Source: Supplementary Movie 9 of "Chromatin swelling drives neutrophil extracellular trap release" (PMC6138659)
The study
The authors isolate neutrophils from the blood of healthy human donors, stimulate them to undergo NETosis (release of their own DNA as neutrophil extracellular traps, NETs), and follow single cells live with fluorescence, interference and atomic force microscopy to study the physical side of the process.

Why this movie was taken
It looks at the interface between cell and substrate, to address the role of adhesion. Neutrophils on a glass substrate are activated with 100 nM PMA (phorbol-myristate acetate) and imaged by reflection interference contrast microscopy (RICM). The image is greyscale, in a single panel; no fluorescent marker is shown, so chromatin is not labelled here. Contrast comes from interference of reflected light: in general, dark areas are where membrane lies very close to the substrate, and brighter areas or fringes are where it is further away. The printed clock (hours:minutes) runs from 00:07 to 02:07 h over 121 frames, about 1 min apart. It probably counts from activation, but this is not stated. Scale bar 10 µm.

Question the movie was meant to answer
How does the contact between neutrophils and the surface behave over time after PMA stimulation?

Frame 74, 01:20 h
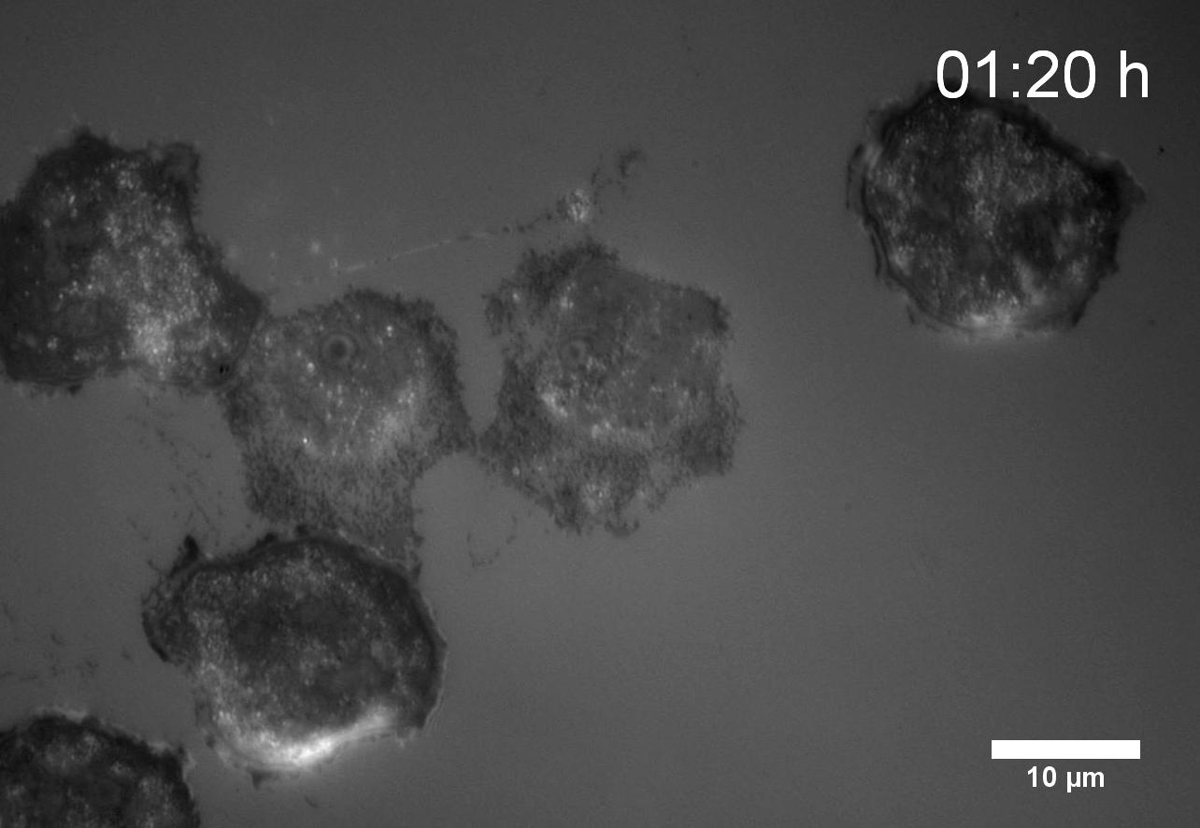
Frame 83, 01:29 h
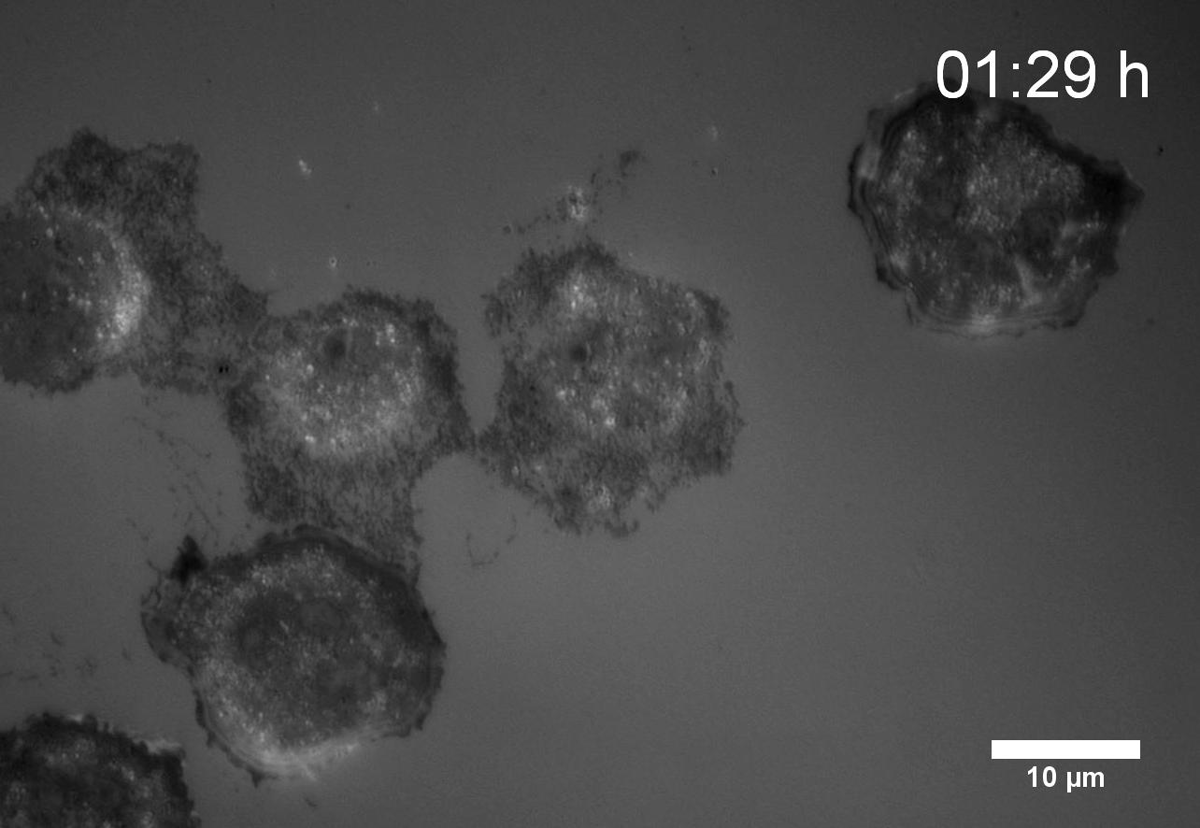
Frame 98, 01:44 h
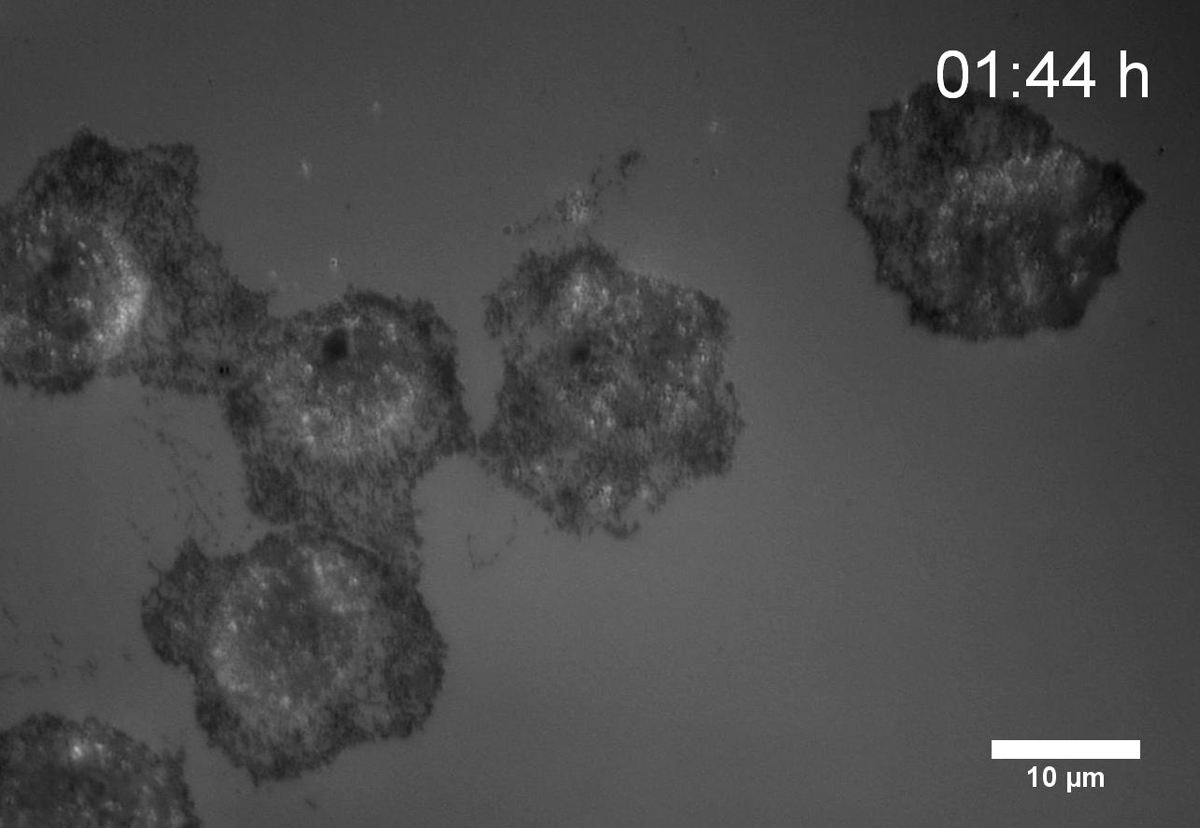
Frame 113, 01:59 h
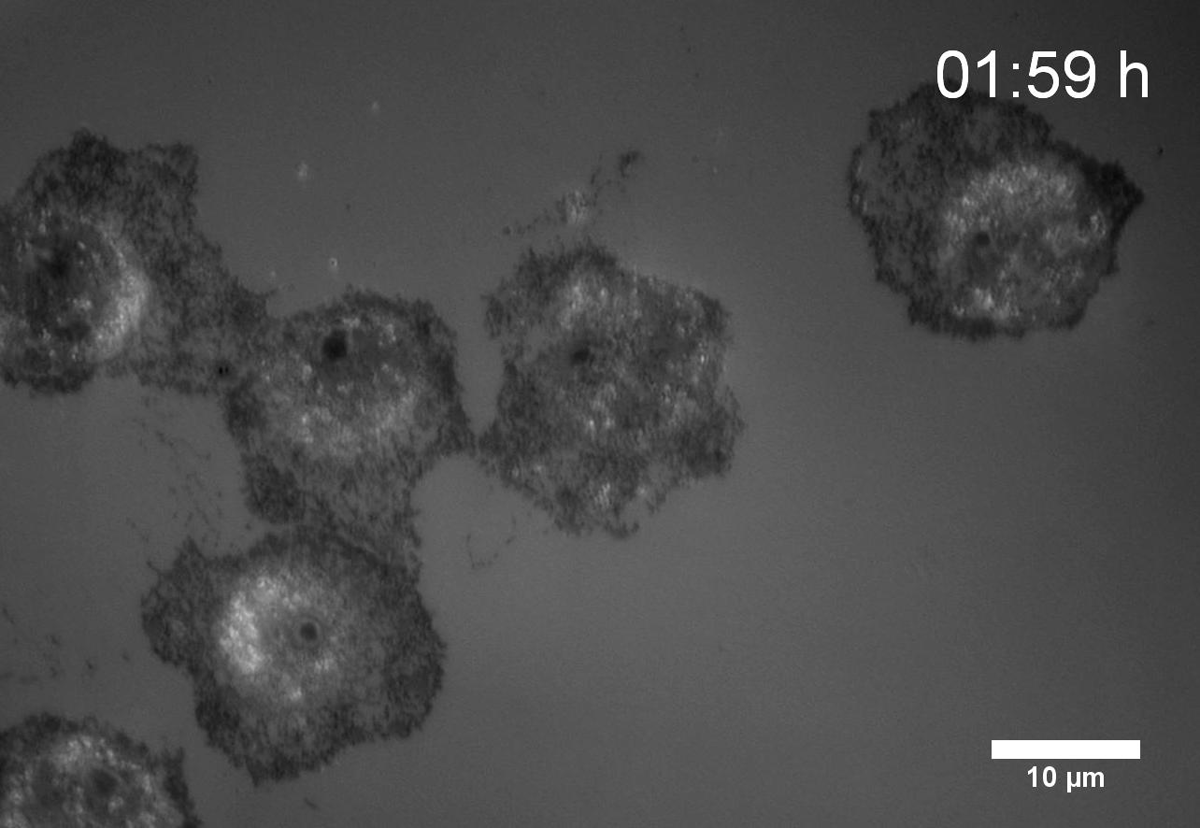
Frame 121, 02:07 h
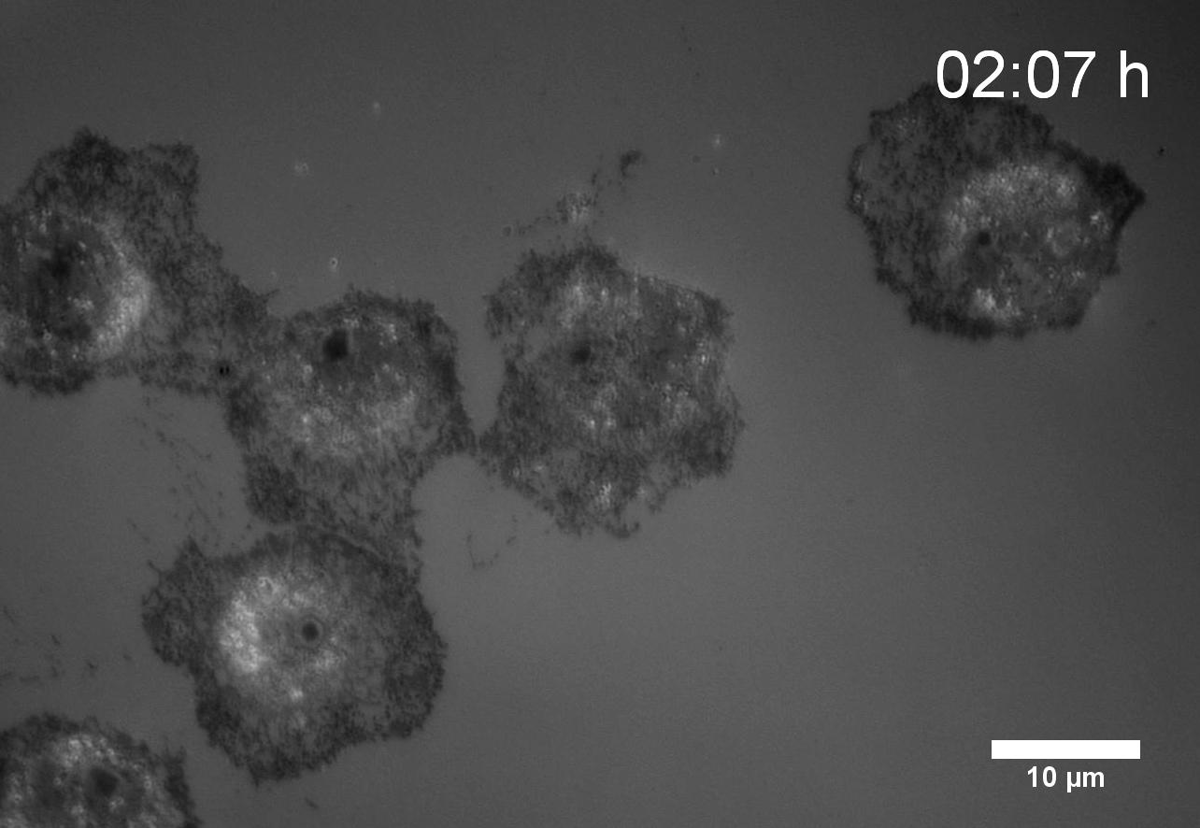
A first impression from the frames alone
A small ringed spot appears under the rounded body before the second, abrupt texture change, then darkens and stays for the rest of the movie. Seen: the central cell has a faint ringed spot at 01:19-01:20, while its round zone is still smooth and before it turns granular (01:22-01:25). The lowest cell shows a ringed spot at 01:49, before its bright granular crescent is present at 01:53. The isolated cell has a spot at about 01:49. The spots then darken and stay in place; the central one keeps darkening over tens of minutes. Note 19 treats spot and texture change as one event, but this order makes the spot a possible starting site. Inference: a dimple where swollen contents press the basal membrane onto glass, a residual centrosome or cortex tether, or a ventral opening where NET material first reaches glass. The fringes around it fit a local height minimum. The outermost cell has an irregular dark core and the sixth cell several spots, so one spot per cell is not universal. I know of no described structure of this kind, though I cannot exclude that one exists.

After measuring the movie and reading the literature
Ringed spot under some dying neutrophils before freeze
Under some neutrophils dying by NET release (measured in 3 of 11 cells looked at closely, by eye in 5), a micrometre-sized spot with interference rings, like those of a ball close to glass, appears before the cell's underside stops changing, and then darkens and stays.

When a neutrophil dies by NETosis it spreads, then rounds into a ball and leaves membrane on the glass. The first reader saw a small ringed spot appear under the ball before the underside changes texture, then darken and stay. I confirm this in part. Counting all cells viewed closely in three RICM movies, rings exceed a measured null before the freeze in 3 of 11 (two here, one in Movie 10); two more here show rings by eye only. Of the three cells the reader named, the central and lowest hold; the isolated one has a dark spot without proven rings.

In the central cell the ring match is 0.50-0.60 at frames 72-76 (null maximum 0.34) while the texture freezes gradually, reaching 0.87 self-correlation at 77; the lead is thus 1-5 min by definition of the freeze. In the lowest cell the ring is seen from frame 100-101 but clears the null only at 103, just before the one-step change at 103-104. In Movie 10 rings at frames 81-96 precede a freeze at 107-109. The template also passed 0.34 at three off-spot places (up to 0.39), so only values well above this count.

What is seen is a dark core with one or two rings. What is inferred is the cause. In the central cell spacing in r^2 gives a radius of curvature near 4-6 µm, the size of the rounded cell, so Newton's rings under a ball are the simplest reading (lamp and filter). This rests on a flexible fit and an unknown wavelength. The curvature also varies: it rises and falls in Movie 10 and shrinks after the freeze in the lowest cell, so I claim no flattening. Chromatin ball and cell body cannot be told apart, and whether the freeze is lysis is untested, as there is no DNA or dye signal.

Does the spot start the texture change? The needed spatial test was run and came out against it in 2 of 3 cells: in the lowest cell the spot region changes least, in Movie 10 the change is everywhere; only the isolated cell changes most at its core. One frame per minute could hide a fast spread. A slide of about 1.6 µm before the freeze in Movie 10 also argues against a fixed opening.

The source paper uses RICM only for adhesion, rounding and membrane left behind; Supplementary Fig. 4c, showing this field, skips the ringed stage. Ring patterns under spheres are known RICM optics (PMC6445513). I found no report in NETosis, but one key paper was unavailable. This is a real, partly repeated and mostly ordinary detail.

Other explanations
1. Chromatin ball rather than cell body as the curved surface: same geometry, not separable here; included in the 70%.
2. Starting site of the texture change or a ventral opening (first reader): the order is compatible in 3 cells, but the spatial test came out against it in 2 of 3 cells with an abrupt step. Lowest cell 103->104: mean change +5.5 to +9.5 at the spot, +14 to +16 elsewhere. Movie 10: change everywhere, largest outside the core (108->109: -14 core, -19 to -21 at 0.6-2.5 µm). Isolated cell: core changes most (+12.0 against +3 to +6), which is for it. At 1 frame/min a fast spread could be missed. About 12%.
3. Centrosome or cortex tether: 4-6 µm curvature is too broad; paper reports tubulin dots gone by start of P2. Not tested with a label. About 8%.
4. Vacuole or other internal body: would need a similar large radius. About 6%.
5. Debris, lens defect, focus or compression: different onsets, motion and recurrence in Movie 10 speak against it. About 4%.

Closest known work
Nearest opened: PMC6445513 (passages): RICM of soft spheres on glass, ring patterns giving sphere and contact radius. Same optics; synthetic particles, no cells or death.
PMC6138659 (source, opened): same movie; rounding and membrane left behind, no spot, rings or order.
PMC6781793 (passages opened): same group and RICM optics; fixed neutrophils, adhesion only.
Not opened, search abstracts only: PMC3482193 (RICM of swelling hepatocytes), PMC10486724 (AFM of NETosis stages).
PMC7132277 (live imaging of NETosis): unavailable, so prior description is not excluded.
Left as new: that such a pattern occurs under 3 of 11 PMA-treated neutrophils before the texture freeze, with a dark spot remaining.

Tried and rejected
Unconstrained radial-symmetry search: locked onto other features and null sites scored as high (0.38), so it gave no support and was replaced by the template with a null set. Granularity (high-pass s.d.) was a weak clock: central cell already rising before the ring (4.0 to 5.6 from f60 to f72) and isolated and next cells hardly change; 1-min self-correlation was used instead. By granularity alone the order in the central cell would not be established. First fit script gave no output and was rewritten. Spread of the change from the spot: against in 2 of 3 cells. Flattening of curvature with time: not consistent, dropped. Fixed twin black dots near the outermost cell were not counted. Grey discs about 2 µm wide under flat cells at f56-64 were seen but not traced to later spots.

